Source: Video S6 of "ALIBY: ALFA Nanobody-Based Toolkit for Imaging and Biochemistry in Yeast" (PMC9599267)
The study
The authors build plasmids for budding yeast (Saccharomyces cerevisiae) that add a short ALFA tag to the C terminus of a chosen protein at its own genomic locus, and that express a nanobody binding this tag, fused to the fluorescent protein mNeonGreen. They test the kit for live imaging and biochemistry.

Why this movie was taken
It is one of the time-lapse examples of tagged proteins with different locations in the cell. The tagged protein is Exo84, a component of the exocyst complex, which delivers secretory vesicles to the plasma membrane. Left: Exo84-ALFA seen through the nanobody-mNeonGreen, expressed from the TEF1 promoter (green). Middle: Cdc3-mCherry, a septin used as bud neck and cell cycle marker (red). Right: merge. Laser scanning confocal, 7 z-slices 0.5 µm apart, cells grown in synthetic complete medium at 30°C. One frame per minute, 0 to 79 min on the printed clock. Scale bar 5 µm.

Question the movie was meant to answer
Where is Exo84-ALFA in the cell over time, relative to Cdc3, and does its distribution change as the bud grows?

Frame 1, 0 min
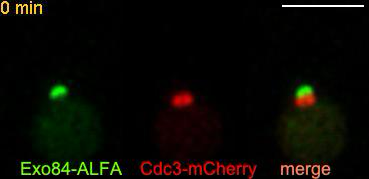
A budding yeast cell grows by sending secretory vesicles to one chosen patch of its surface, and here it has just started a bud. From other work, Cdc42 marks that patch, formin-built actin cables lead to it, and the myosin Myo2 carries vesicles along them. The eight-subunit exocyst, which includes Exo84, then tethers the vesicles to the plasma membrane before SNAREs fuse them, adding membrane and wall-building enzymes. Septins such as Cdc3 assemble at the bud's base, where they act as a scaffold and help confine membrane-bound factors to the bud.

Exo84 forms a compact cap about 1 µm across, directly beyond the Cdc3 band, so exocytosis is probably focused on a very small bud growing from the roughly 4 µm mother. The two proteins lie side by side with little overlap: Exo84 at the growing surface, septins at the neck. Cdc3 appears as two partly merged lobes, as expected for a ring or collar seen from the side. The weak haze in the mother probably includes unbound nanobody, since the TEF1 promoter is strong, so it cannot be read simply as cytosolic Exo84.

The movie will test whether Exo84 stays at the bud tip, spreads or moves to the neck as the bud grows.

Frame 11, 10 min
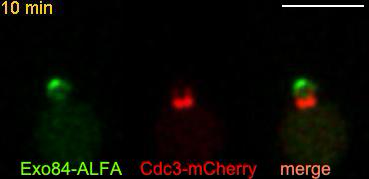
The bud is enlarging by adding membrane beyond the septin neck, and Exo84 now lines its surface instead of filling one small cap. The far edge of the Exo84 signal has moved from about 1 to 1.5 µm beyond the Cdc3 band. From about 7 min the cap opens into a crescent, then a partial ring around a dim centre, as expected for exocyst held at the membrane of a bud now large enough to resolve. Exo84 stays strongest toward the tip, slightly to one side, so vesicle delivery is probably still polarized; the uneven rim may reflect a wandering Cdc42 patch.

Cdc3 stays concentrated at the neck, but two faint arms now reach along the bud's sides. They probably mark septins extending onto the bud cortex. Bleed-through from mNeonGreen is unlikely, because the arms are not brightest where Exo84 is. Exo84 has not gathered at the neck.

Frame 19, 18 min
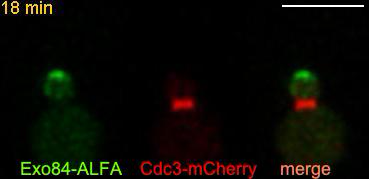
The bud keeps growing mainly from its tip, because Exo84 still concentrates vesicle tethering there. The tip of the Exo84 signal is now about 2.1 µm beyond the Cdc3 band, up from about 1.5 µm, and the bud has widened to nearly 2 µm. The septin-marked neck stays about 1.4 µm wide, so the new surface is going into the bud while the neck keeps its size.

Exo84 does not spread steadily. It shifts within minutes between a dense patch, sometimes off to one side, and a wider crescent. At 17 min it lines much of the bud, but by 18 min a cap again stands out at the tip. This supports a mobile polarity site, probably from competing Cdc42 clusters and changing vesicle supply, although focus could contribute. The bud is probably still in its apical growth phase.

Cdc3 remains a compact neck band. Its cortical arms persist but are mostly fainter than at 10 min, perhaps as septins thin over the expanding cortex. Exo84 has still not gathered at the neck.

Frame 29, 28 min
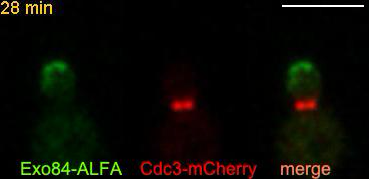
The bud keeps growing by exocytosis concentrated in its outer half, but the site of delivery keeps moving, with Exo84 more often spread as a broad crescent than packed into a single tip cap. The tip has advanced from about 2.1 to 2.7 µm beyond the Cdc3 band, while the bud has widened less, to about 2.1 µm, so growth is still biased along its axis.

The crescent swings toward one flank by 21 min and broadens by 23 min. At 24 min Exo84 packs into a dense patch on the opposite shoulder of the tip, the strongest of this interval. It then spreads into a broad tip cap at 25 to 26 min, thins into patches around the whole rim at 27 min and leans toward the tip and one flank again at 28 min. This jump from flank to flank, with a brief all-round stage, supports a mobile polarity site rather than a completed switch to isotropic growth. The lower peak at 28 min could reflect spreading, but focus may contribute. Brief Exo84 spots near the bud base at 19, 25 and 27 min do not persist, so they are not recruitment to the neck.

The septin neck stays about 1.4 µm wide. Its two lobes lie side by side across the neck, consistent with the edges of one ring or collar, not the mother-bud split of cytokinesis. The cortical Cdc3 arms have faded into a weak haze.

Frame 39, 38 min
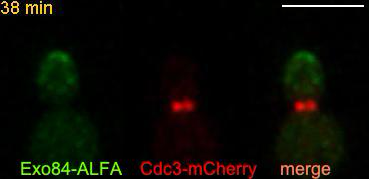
The bud is now widening as well as lengthening, as Exo84 spreads vesicle tethering over more of its surface. Its tip has advanced from about 2.7 to 3.4 µm beyond the Cdc3 band, and its width has grown from about 2.1 to 2.5 µm, a clearer gain than in the previous interval.

Exo84 still gathers into a dense patch at the tip at 31 min and a double patch at 33 min, so the polarity site remains mobile. From 36 min a thinner, patchy rim reaches farther down both flanks, with only a modest tip maximum at 38 min. The mother's haze has not obviously dimmed, which favours redistribution over bleaching alone. This may begin the apical-to-isotropic switch, which in other work is driven by Clb-Cdk1 activity, but earlier spreads reversed.

The Cdc3 neck remains unsplit and about 1.4 µm wide, without Exo84 enrichment, so nothing here indicates cytokinesis.

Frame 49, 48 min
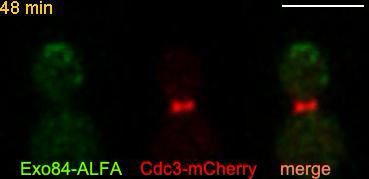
The bud is now growing in all directions, and exocyst tethering is breaking up from one dominant site into several small ones. The tip has moved from about 3.4 to 3.9 µm beyond the Cdc3 band while the bud has widened from about 2.5 to 3 µm, so length and width now grow at similar rates.

The spread at 38 min was not yet a lasting switch: Exo84 packed into a dense off-axis patch near the tip at 40 min and split into two patches at 41 min. From 43 min no comparably strong cap returns. Instead, Exo84 forms a dim rim, then scattered patches, including one low on a flank at 46 min and another on the opposite flank at 48 min. These are probably short-lived delivery sites as Cdc42 polarity weakens, although a loose tip bias remains. Spots inside the outline may lie on cortex above or below mid-plane, or on vesicles.

The Cdc3 neck stays unsplit and about 1.4 µm wide, without Exo84 enrichment, so tethering has not turned to cytokinesis.

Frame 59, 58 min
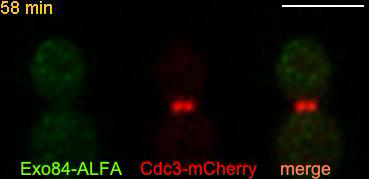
The bud has now largely given up tip-directed growth: Exo84 no longer holds a dominant patch, and tethering is dispersed among weak, brief sites over the bud. The last tip bias fades in steps, from a patch on one shoulder of the tip at 50 min, to a small tip spot with a thin rim at 51 min, to a diffuse broad cap at 53 min. After that only scattered puncta remain. One bright spot about 1.3 µm from the septin band at 55 min is gone a minute later, so it was probably a transient vesicle cluster or cortical site, not neck recruitment.

Growth continues modestly, from about 3.9 to 4.2 µm beyond Cdc3 and from about 3 to 3.3 µm wide. This strengthens the case for an isotropic switch, probably through mitotic Clb-Cdk1 weakening Cdc42 polarity, although bleaching may dim the puncta.

The septin neck remains one unsplit, roughly 1.4 µm band without Exo84 enrichment, so the cell shows no sign yet of redirecting secretion for cytokinesis.

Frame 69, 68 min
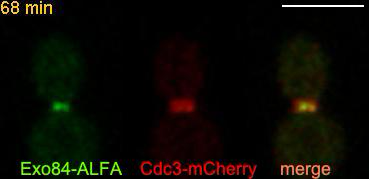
The cell has turned its secretion from bud growth to division: Exo84 first becomes visible at the septin-marked neck at 64 min, after no enrichment there up to 63 min. Until then only weak remnants of growth sites showed, at the bud tip at 60 min and on a shoulder at 61 min; bud signal then fades, and the bud hardly enlarges. A faint Exo84 spot on the mother's cortex beside the neck at 61 min is also lost within a minute or two. Bleed-through is unlikely, because Cdc3 was as bright earlier without any neck signal in the Exo84 channel.

Exo84 spans about 1.1 to 1.2 µm at 64 to 67 min; by 68 min it is brighter and only about 0.9 µm wide, inside a Cdc3 band that has broadened slightly to about 1.4 µm. This early narrowing suggests that tethering follows the ingrowing membrane, delivering membrane and probably chitin synthase Chs2, an exocyst cargo, for the primary septum as the actomyosin ring contracts. In other work, loss of mitotic Cdk activity at mitotic exit redirects secretion to the neck (PMC4951512).

As Exo84 arrives, the neck loses a little over a quarter of its Cdc3 between 64 and 67 min, and the band becomes longer along the mother-bud axis. This is too fast for steady bleaching and matches the 20 to 30% septin loss that accompanies conversion of the hourglass into two rings (PMC8656427), so conversion has probably begun. Two separate rings are not yet resolved.

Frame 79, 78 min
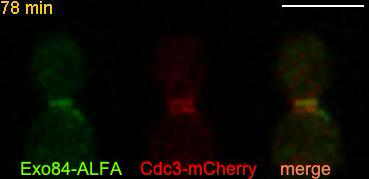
The cell has moved from closing the neck to finishing the wall between mother and daughter, and the mother may already be choosing its next bud site. Exo84 keeps narrowing to about 0.8 µm at 72 min, its tightest, so membrane ingression probably nears completion then. This fits the authors' Myo1 movie, where the actomyosin ring closes about 5 min after the septin loss, much as here. From 73 min Exo84 broadens and dims. By 75 min it fills most of the thickness of the neck, and by 78 min it is a thin bar nearly as wide as the septin band. This probably reflects secretion across the new division membranes for secondary septum building.

Cdc3 shows hints of two layers at 71 to 72 min, not in every frame, and by 78 min is resolved as two parallel rings roughly 0.4 µm apart. The split probably began earlier, with the septin loss at 64 to 67 min. Exo84 sits midway between the two layers until 72 min; from about 74 min its peak shifts to the daughter-side ring, apart from 75 min, when it spans both. The reason is not shown; daughters secrete septum-degrading enzymes under Ace2, which is one possibility.

At 77 min an Exo84 spot appears on the mother's cortex about 0.6 µm beyond the neck's edge, and at 78 min it is a crescent reaching back toward the neck. This fits axial budding, in which G1 Cdc42 polarizes next to the old division site, but two frames cannot confirm it, and clear Cdc3 recruitment is not visible there.

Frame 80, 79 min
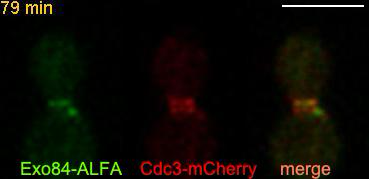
The mother is probably polarizing secretion for its next bud, since the new Exo84 site has now lasted three frames, gained strength and moved about 0.5 µm toward the neck since 77 min. The crescent, about 1 µm long at 78 min, is now a compact spot of about 0.7 µm on the mother's cortex, touching the edge of the neck and brighter than the septum signal. This strengthens the axial-budding reading: in haploid cells, landmarks such as Bud3, Bud4 and Axl2 at the old septin ring guide Cdc42. In such cells active Cdc42 fluctuates around the septin ring until its axis settles in G1, a step lasting about 3 min in mothers and 15 min in daughters (PMC7328677). That would fit both the shifting site here and the lack of such a patch in the daughter. A mobile exocyst cluster or local wall repair remains possible, and no bud is visible yet.

Exo84 at the neck is thinner and patchier, so septum delivery may be winding down. Cdc3 stays as two rings about 0.4 µm apart; a faint haze beside the new site is too weak to call a new septin ring.

Over the cycle, Exo84 moved from bud tip to dispersed bud cortex, then to the neck, and finally to a probable new bud site.

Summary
A budding yeast cell grows and divides by redirecting secretory vesicles. Exocyst, reported here by Exo84, tethers them to the membrane; Cdc3 septins mark the neck. At 0 min Exo84 capped a tiny bud just beyond the septin band. The cap opened into a crescent by 10 min, then shifted repeatedly between tip, opposite flanks and broader rim until about 41 min, while the bud lengthened. From 43 min no lasting cap returned. Exo84 dispersed into weak puncta and the bud widened, probably because mitotic Clb-Cdk1 weakens Cdc42 polarity. Growth slowed, and at 64 min Exo84 appeared at the neck. It narrowed inside the septin band to about 0.8 µm at 72 min, consistent with delivery behind an ingrowing membrane, then spread across the neck by 78 min, probably for secondary septum building. Cdc3 lost a little over a quarter of its neck signal at 64 to 67 min, hinted at two layers from 71 to 72 min and was clearly two rings by 78 min. From 77 to 79 min Exo84 gathered on the mother's cortex beside the neck, probably at its next bud site.

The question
The movie answers both parts clearly for this one cell. Exo84 lies beyond the Cdc3 neck during bud growth, first as a tip cap (0 min), then as a tip-weighted rim (18 min), then as scattered cortical patches (48 min). So its distribution does change as the bud grows. Apart from brief spots near the bud base, it shows no neck enrichment until 64 min; it then sits within the septin band (68 to 72 min) and, from about 74 min, mostly along the daughter-side ring, with a mother site beside the neck from 77 min. The answer is only partial on amount: bleaching, focus and unbound nanobody prevent reading dimming as Exo84 loss. The link to membrane ingression and the new bud site is inferred.

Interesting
First, the Exo84 cap repeatedly dispersed and regathered before 43 min, crossing from one flank at 21 min to the other at 24 min. This could reflect competing Cdc42 clusters or uneven vesicle supply. I am moderately sure the movement is real, but not of its cause. Faster volumetric imaging with a Cdc42-GTP sensor and Sec4 would test it.

Second, late neck Exo84 shifted from mid-neck at 72 min to the daughter-side septin ring from about 74 min. Because it was centred minutes earlier, a fixed channel offset is unlikely to explain it, so I am moderately confident in the shift. Daughter-biased secretion of separation enzymes is possible, but confidence is low: one cell, and the shift is near the resolution limit. Measure many cells with a membrane marker, with and without Ace2.

Third, the mother gained an Exo84 site at 77 min while septum signal remained, and the daughter had none. The mother may repolarize before septum work ends. I am moderately confident, partly because the mother in the authors' Bud4 movie later forms a new septin site beside the old neck; but repair or a mobile cluster is possible. Longer movies should show Cdc42, new septins and a bud there; deleting BUD3 or AXL2 in haploids should move the site.

